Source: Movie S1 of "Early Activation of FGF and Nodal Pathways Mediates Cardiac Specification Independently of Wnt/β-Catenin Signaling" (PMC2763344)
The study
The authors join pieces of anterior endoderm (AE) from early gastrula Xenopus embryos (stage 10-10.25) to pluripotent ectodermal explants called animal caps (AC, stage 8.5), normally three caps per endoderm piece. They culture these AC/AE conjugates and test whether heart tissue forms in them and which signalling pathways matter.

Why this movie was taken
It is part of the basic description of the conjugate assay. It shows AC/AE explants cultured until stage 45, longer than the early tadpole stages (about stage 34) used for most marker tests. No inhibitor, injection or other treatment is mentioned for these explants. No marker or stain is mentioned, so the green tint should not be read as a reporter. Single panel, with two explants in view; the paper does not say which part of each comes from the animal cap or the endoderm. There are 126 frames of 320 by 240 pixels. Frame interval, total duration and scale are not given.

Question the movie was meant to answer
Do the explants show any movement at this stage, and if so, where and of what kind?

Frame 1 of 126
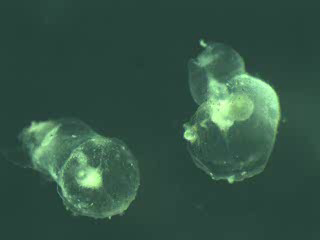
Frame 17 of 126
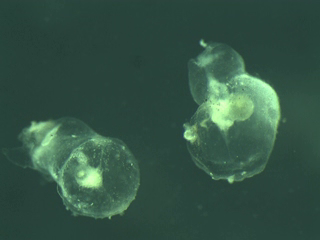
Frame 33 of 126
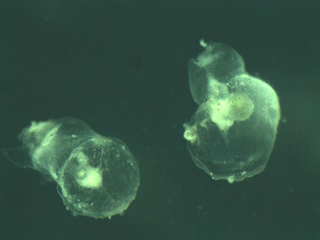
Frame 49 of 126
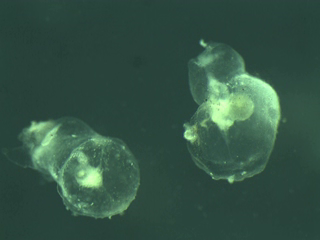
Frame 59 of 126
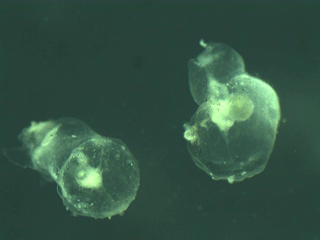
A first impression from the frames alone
Two explants in one dish keep different, independent rhythms. The notes give about 3.96 frames per beat in the larger explant and about 2.6 in the smaller. Their relative phase changes: they move in opposite senses at frames 68-69 and together at frame 81. Flicker, vibration or a shared current should drive both at one frequency. Each explant therefore probably made its own pacemaker. Why the rates differ at the same stage and temperature is unexplained; muscle type (atrial- or ventricular-like), tissue size or mechanical load could matter. Sampling is coarse, so either period may be an alias of a faster beat.

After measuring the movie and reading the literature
Two lab-grown frog heart explants twitch at different rhythms
In one movie, two neighbouring pieces of frog embryo tissue induced to make heart muscle twitch steadily at two different rhythms that do not lock together, as would be expected if each sets its own pace.

What cannot be tested comes first. The movie holds one pair of explants, no time base, no marker and no electrical signal. It can show whether the two move at one frequency; it cannot show a pacemaker or why rates differ.

Anterior endoderm induces heart muscle in animal cap tissue, and some conjugates later beat. Both explants here (2 of 2) move rhythmically, at different sampled frequencies. The larger repeats every 3.96 frames (0.2524 cycles per frame, 95% 0.2522-0.2526), the smaller every 2.63 (0.3808, 0.3804-0.3811). Both rhythms run throughout. Over the whole movie, 75 of 75 significant tiles in the larger carry its rate and 28 of 28 in the smaller carry the other; none of three background regions carries either. There is no 1:1 locking (index 0.002), which explains the changed relation the first reader saw between frames 69 and 81.

Some measurements qualify this. After registration the smaller explant has a faint broad excess around the larger one's rate (0.234 against a nearby mean of 0.212), not explained by its own harmonics. Raw movement and whole-body shifts show no such excess, and in quiet frames an imposed movement of 0.05 px was clearly visible. Slight passive transmission is therefore possible; entrainment is not seen. In late frames 24 of 73 tiles in the larger explant peak near 0.5, which its second harmonic or scene jitter could give. The 3:2 relation stays flat early, then drifts significantly, so strict locking is rejected but brief weak coupling is not.

A scene-wide jerk near frame 60 moves both explants, but the rhythms precede it. Vibration, flicker and compression do not predict two local frequencies. Aliasing hides the true rates and which explant is faster, but cannot split one shared rate, because the same frames sample both.

The likeliest reading is one autonomous cardiac focus in each of these two conjugates. This is inferred from the separate rhythms and from the authors' finding that 71% of 74 conjugates have one cardiac locus. Heart identity rests on the paper's markers and legend. The proposed causes, chamber type, size or load, are untested.

The paper reports rhythmic beating, but I found no rates in the text read or in main Figures 1-8, S3 and S4. Beating frog cap explants and wide rate variation between stem-cell-derived clusters are already published. What remains new is this one measured pair: a sound but expected result.

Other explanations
1. Shared vibration, current or flicker drives both beats (<2%). For: a scene-wide jerk near frame 60 with shared low-frequency shifts (coherence 0.95-0.98). Against: different lines, neither in the background, both present before the jerk.
2. Codec artefact (<1%). For: differences rise every 8-9 frames. Against: no background peak; each line local to one explant.
3. One rate split by harmonics (about 2%). For: ratio 1.509. Against: significant 3:2 drift. Neither explant has a narrow line at 0.1265, though L has a broad hump there (0.312, with 0.336 at 0.118), so this search is weak.
4. Weak mechanical or optical transmission without entrainment (about 10%). For: the faint bump in S. Against: broad rather than a sharp line; rigid shifts show nothing; absent from L. It would not remove the need for two rhythms.
5. Brief or weak 3:2 coupling (about 3%). For: early flat phase. Against: later drift; no known link between the pieces. Too short a clip to exclude.
6. One rhythm is not cardiac, for example smooth muscle, whose actin these conjugates express (about 8%). Not excluded by the movie. Skeletal muscle is unlikely: MLC1 absent.
7. A second rhythm near 0.47-0.5 (about 5%). For: the broad S band and 0.5 tiles in L. Against: no S tile is dominated by it in either half (0 of 14, 0 of 10), and 2 x 0.252 folds to 0.496 in L. Scene jitter or harmonics fit better.

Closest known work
Nearest in system: PMC5814753 (passages opened): stage-45 activin-induced Xenopus cap explants beat rhythmically, one example filmed of 45. Same: induced frog cardiac tissue beating in culture. Different: activin, and no two-explant rate comparison in the passages read.
Nearest in principle: PMC3396384 (passages opened): 103 beating human iPS clusters vary widely in rate; the four atrial-like clusters of one batch ran at 32-183 bpm. Different species, not two pieces in one field.
PMC2763344 (source, opened): beating reported, rates not found.
PMC4798847 (passages opened): GATA4-derived secondary heart-like transplants, 46% of 220 beating; no rate comparison seen.
PMC11406323 (passages opened): intact tadpole heart rates; cannot calibrate a movie without a time base.
PMC6411699 (word search, no match).
PMC8313529 (abstract only, not opened): compression raises cardiac spheroid beat frequency.
Left as new: only a measured pair of unequal, unlocked sampled frequencies in anterior-endoderm-induced conjugates.

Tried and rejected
- Beating beginning at frame 60: rejected, both rhythms run from frame 1.
- Strict 3:2 locking over the movie: rejected by drift.
- Shared frame-timing error: frequency fluctuations uncorrelated (-0.02).
- Explaining the faint excess at L's rate in S as S's own folded second harmonic (0.238): tested and failed; removing that harmonic left 0.233.
- My earlier claim that leakage equals the noise floor: withdrawn for S, kept for L.
- My earlier claim that every tile carries only one rate: narrowed; it holds for the whole movie, but 6 of 63 early and 24 of 73 late L tiles peak at 0.5.
- The earlier 0.1 px injection used the whole movie including the jerk; repeated in quiet frames, 0.05 px is clear.
- Choosing the true alias from wave shape: flow maps did not identify contraction.
- Beats per minute: no time base.

